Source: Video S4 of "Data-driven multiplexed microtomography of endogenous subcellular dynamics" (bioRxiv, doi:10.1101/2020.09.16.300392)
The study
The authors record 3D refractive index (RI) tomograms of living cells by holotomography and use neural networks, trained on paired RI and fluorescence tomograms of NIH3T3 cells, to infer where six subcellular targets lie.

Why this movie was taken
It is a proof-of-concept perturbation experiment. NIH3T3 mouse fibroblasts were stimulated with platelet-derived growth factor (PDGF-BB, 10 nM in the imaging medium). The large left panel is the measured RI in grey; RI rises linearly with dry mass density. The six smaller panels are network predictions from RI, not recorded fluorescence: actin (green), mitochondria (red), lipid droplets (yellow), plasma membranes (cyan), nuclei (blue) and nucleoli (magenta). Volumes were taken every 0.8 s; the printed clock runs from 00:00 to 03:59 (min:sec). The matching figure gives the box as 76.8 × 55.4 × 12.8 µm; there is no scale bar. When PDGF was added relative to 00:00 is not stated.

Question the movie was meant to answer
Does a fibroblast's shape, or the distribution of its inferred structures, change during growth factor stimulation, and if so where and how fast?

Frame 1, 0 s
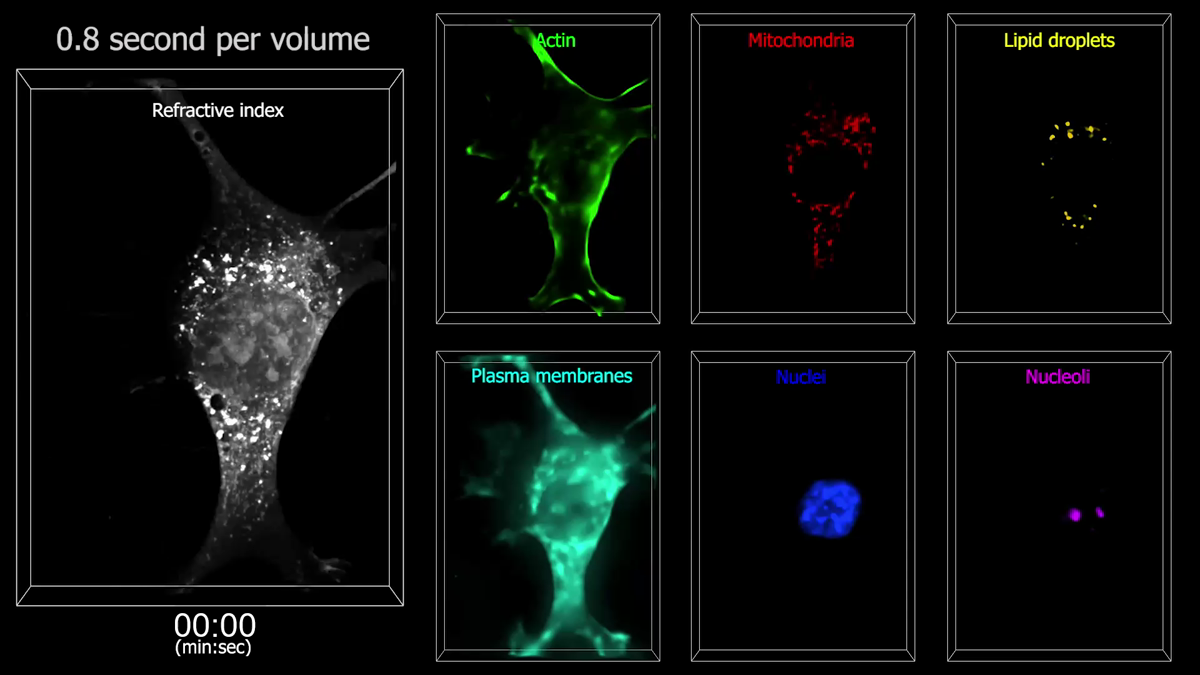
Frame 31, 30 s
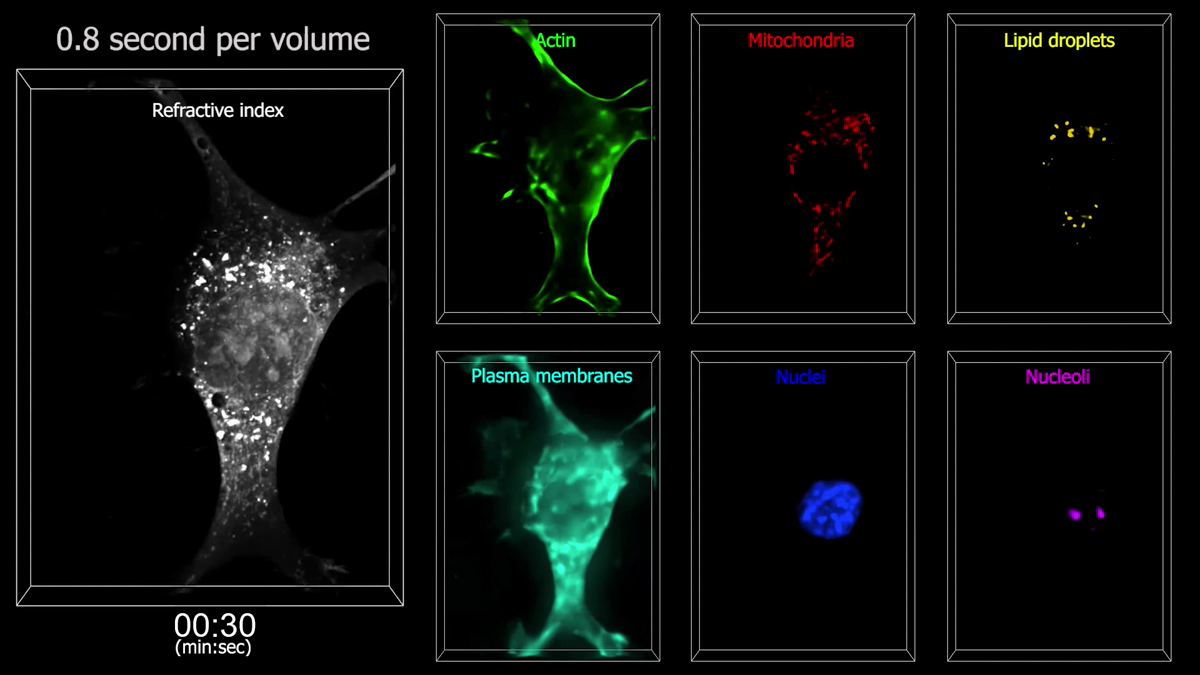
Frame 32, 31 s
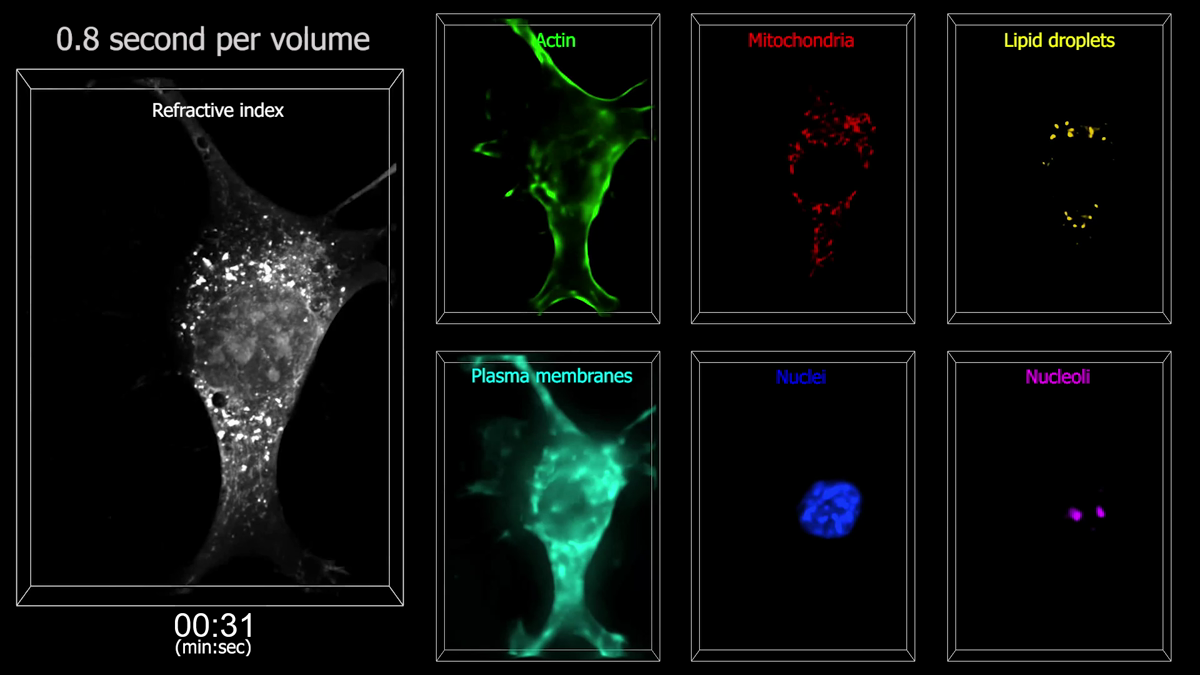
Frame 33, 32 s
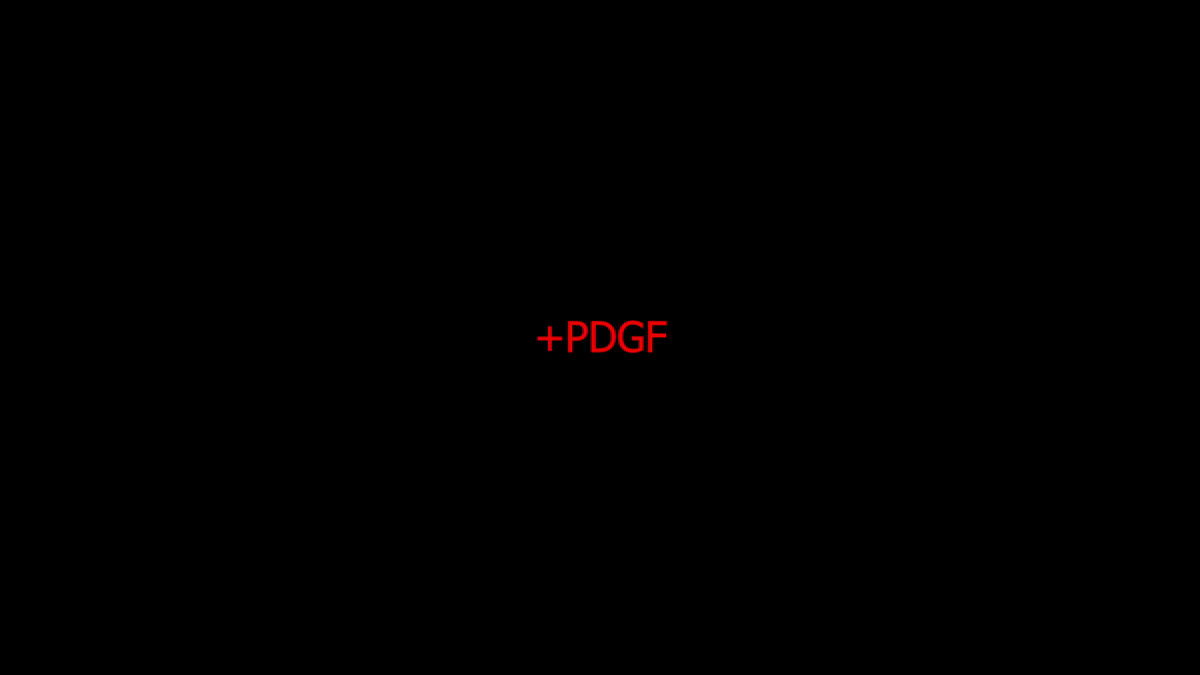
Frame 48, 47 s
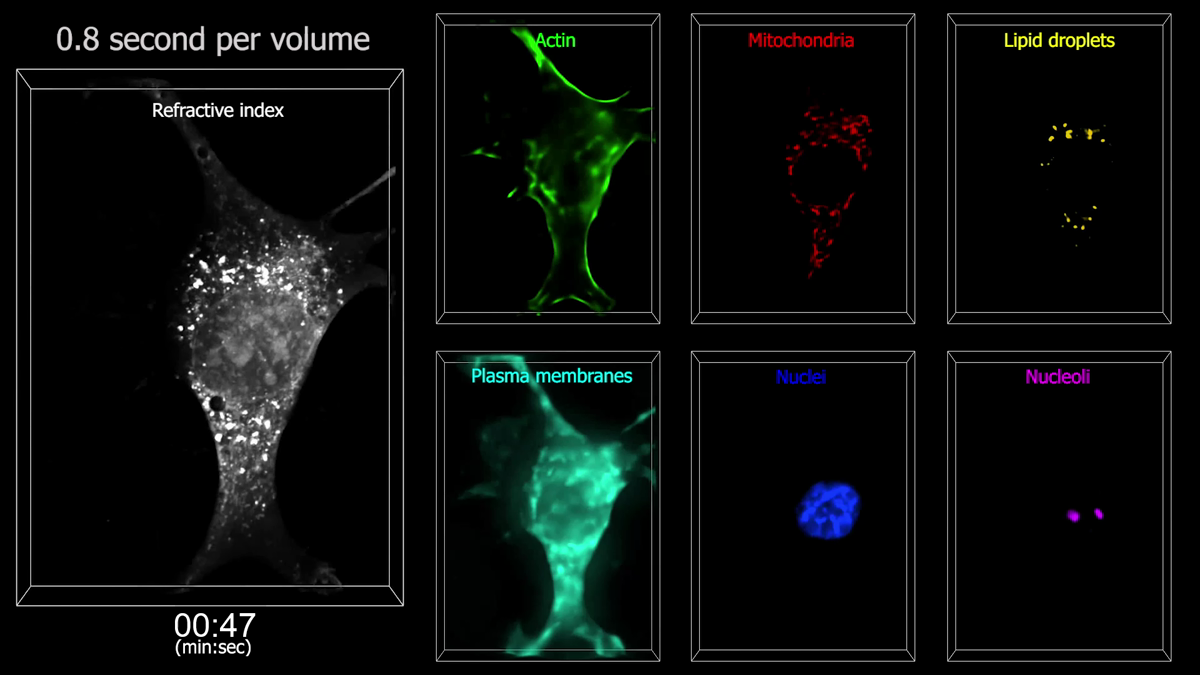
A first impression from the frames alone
A vacuole that existed before PDGF moves inward faster after it, while its process loses dry mass. Seen: one round low-RI inclusion can be followed from process to base, about 10 µm in all. By earlier measurement it moves at nearly 2 µm/min before PDGF, 4–6 µm/min between 47 and 104 s, then slows at the base while the process becomes a low-RI strand. Inference: because vacuole and cytoplasm leave together, bulk flow toward the body (falling anchorage or local contraction) fits better than transport of a single cargo. It predates PDGF, so it is not a PDGF-induced macropinosome. Acceleration during stimulation is unexplained by the background, but there is no vehicle control.

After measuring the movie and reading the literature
A fibroblast arm empties inward around PDGF addition
In one arm of one mouse fibroblast, a small vacuole already drifting toward the cell body moved about 1.5 to 2 times faster after growth factor was added, together with the dense material close around it; without a control, the cause of the speed-up cannot be told.

No vehicle, myosin or microtubule control exists for this movie, and the evidence is one vacuole in one process of one cell. What follows about cause is therefore untested.

The observation itself is real. A round, low-index vacuole sits in the upper process in the first frame and can be followed to the end. It moves inward 8.5 µm by 135 s and 10.5 µm by 239 s. Centre tracking gives 2.3 µm/min before PDGF, 4.9 at 47–104 s and about 1.1 after 135 s. A second method gives a smaller rise, from 2.3 to about 3.4–3.5, so the speed-up is 1.5- to 2.1-fold. Control regions move much less, although two control readings reach 1.25 µm/min.

Its surroundings move too, but only locally. The dense trailing edge retreats at 6.5 µm/min during 75–104 s, and one smaller vacuole ahead speeds up from 1.5 to 3.7. Material 2 µm ahead doubles in speed, from 1.4 to 2.8. A place 9 µm along, before the vacuole arrives, goes from 0.3 to 1.9. Yet 5 to 7 µm ahead nothing speeds up, and 3.5 µm behind the material is already still. Individual spot tracks gave mixed results with few spots, and stationary remnants are left in the emptied part. The first reader's prediction that all particles move together fails. A short slug of dense contents retracting and compacting against a still base fits best; a motor-driven vacuole dragging nearby material is less likely but open.

The emptying did not begin with PDGF: inward motion and a 14% fall in distal signal occur in the first 31 s. The rendering is not integrated dry mass and the whole cell dims later, so loss of dry mass is only suggested.

The source text retrieved speaks of lamellipodia and actin, not this event. Figure 3E plots whole-cell volume falling and mass density rising at 55–110 s on the movie clock, overlapping the fast phase. Volume later recovers while the vacuole does not return, and the onset falls in a gap without data.

Spontaneous retraction and disturbance from adding medium remain open as causes of the speed-up. The nearest opened paper reports PDGF-driven protrusion in fibroblasts; rear retraction is established behaviour. This is one well-resolved example of a known process. Several cells with vehicle, a longer baseline and myosin inhibition would decide the rest.

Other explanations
1. Spontaneous retraction that sped up by itself, about 35% for the acceleration: movement and distal loss precede PDGF; speed varies about fivefold within the stimulated period. Against: pre-PDGF speed was nearly steady for 30 s, a short baseline.
2. Disturbance from medium addition, about 20% for the acceleration: shifts of 0.2–0.4 µm and a drop in the right process (15.1 to 12.4, partly recovering) coincide with the gap. Against: fastest motion comes 25–75 s later.
3. Motor-driven transport of the vacuole dragging nearby material, about 20% for the carrier: steady direction, and moving material lies mostly within about 3 µm. Against: trailing edge and compaction move too.
4. Drift, focus or playback artefact, below 5% for the movement. Control patches projected on the same axis: nucleus 0.02, 0.17, 0.47; tail −0.74, −0.48, −0.05; right process −0.17, 1.25 (SD 2.07), 0.13; body 0.13, 0.11, 1.25 µm/min for before, 47–77, 77–107 s. The two 1.25 values go against perfectly still controls, but are well below the vacuole. Granule 5 s steps rise 0.85 to 1.04 px, a 22% rise. If pre-PDGF frames are single 0.8 s volumes (Figure 3E shows about 25 s of pre-data), pre-speed is 2.9 and the centre-tracking ratio 1.7.
5. PDGF-induced macropinosome: excluded for this vacuole, present in frame 1.

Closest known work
Nearest opened: PMC4766498 (passages read): REF52 fibroblasts given PDGF pulses. Same: PDGF and rapid fibroblast edge change. Differs: PDGF gave protrusion with signs of reduced contractility, retraction followed withdrawal, two-minute sampling.
PMC7463699 (passages read): quantitative phase imaging of dry mass in spreading Rat2 fibroblasts; cites rear retraction by stress-fibre shortening and adhesion sliding as established. Differs: no PDGF time course or vacuole in the passages read.
Not opened, abstracts only: PMC7759381 (organelles and F-actin co-move in frog egg extract), PMC7380942 (RhoA/ROCK at the rear), PMC6125338 (myosin-II affects vesicle motion in fibroblasts).
Left as new: only the sub-minute measurement, in one cell, of a vacuole and nearby material moving inward around PDGF addition.

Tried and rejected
The tail registration including the box line gave a false zero and was redone. The first diameter measure failed and was replaced by rays. A period-of-4 frame-difference pattern is not relied on as proof of real-time playback. The trailing edge could not be measured before PDGF, so its acceleration is untested. Patch matching was checked on synthetic shifts of 1–3 px and returned them; fixed places at 3–6 µm are not used as independent evidence because the vacuole passes through those patches. An earlier statement that flow was faster everywhere the vacuole went is narrowed accordingly.

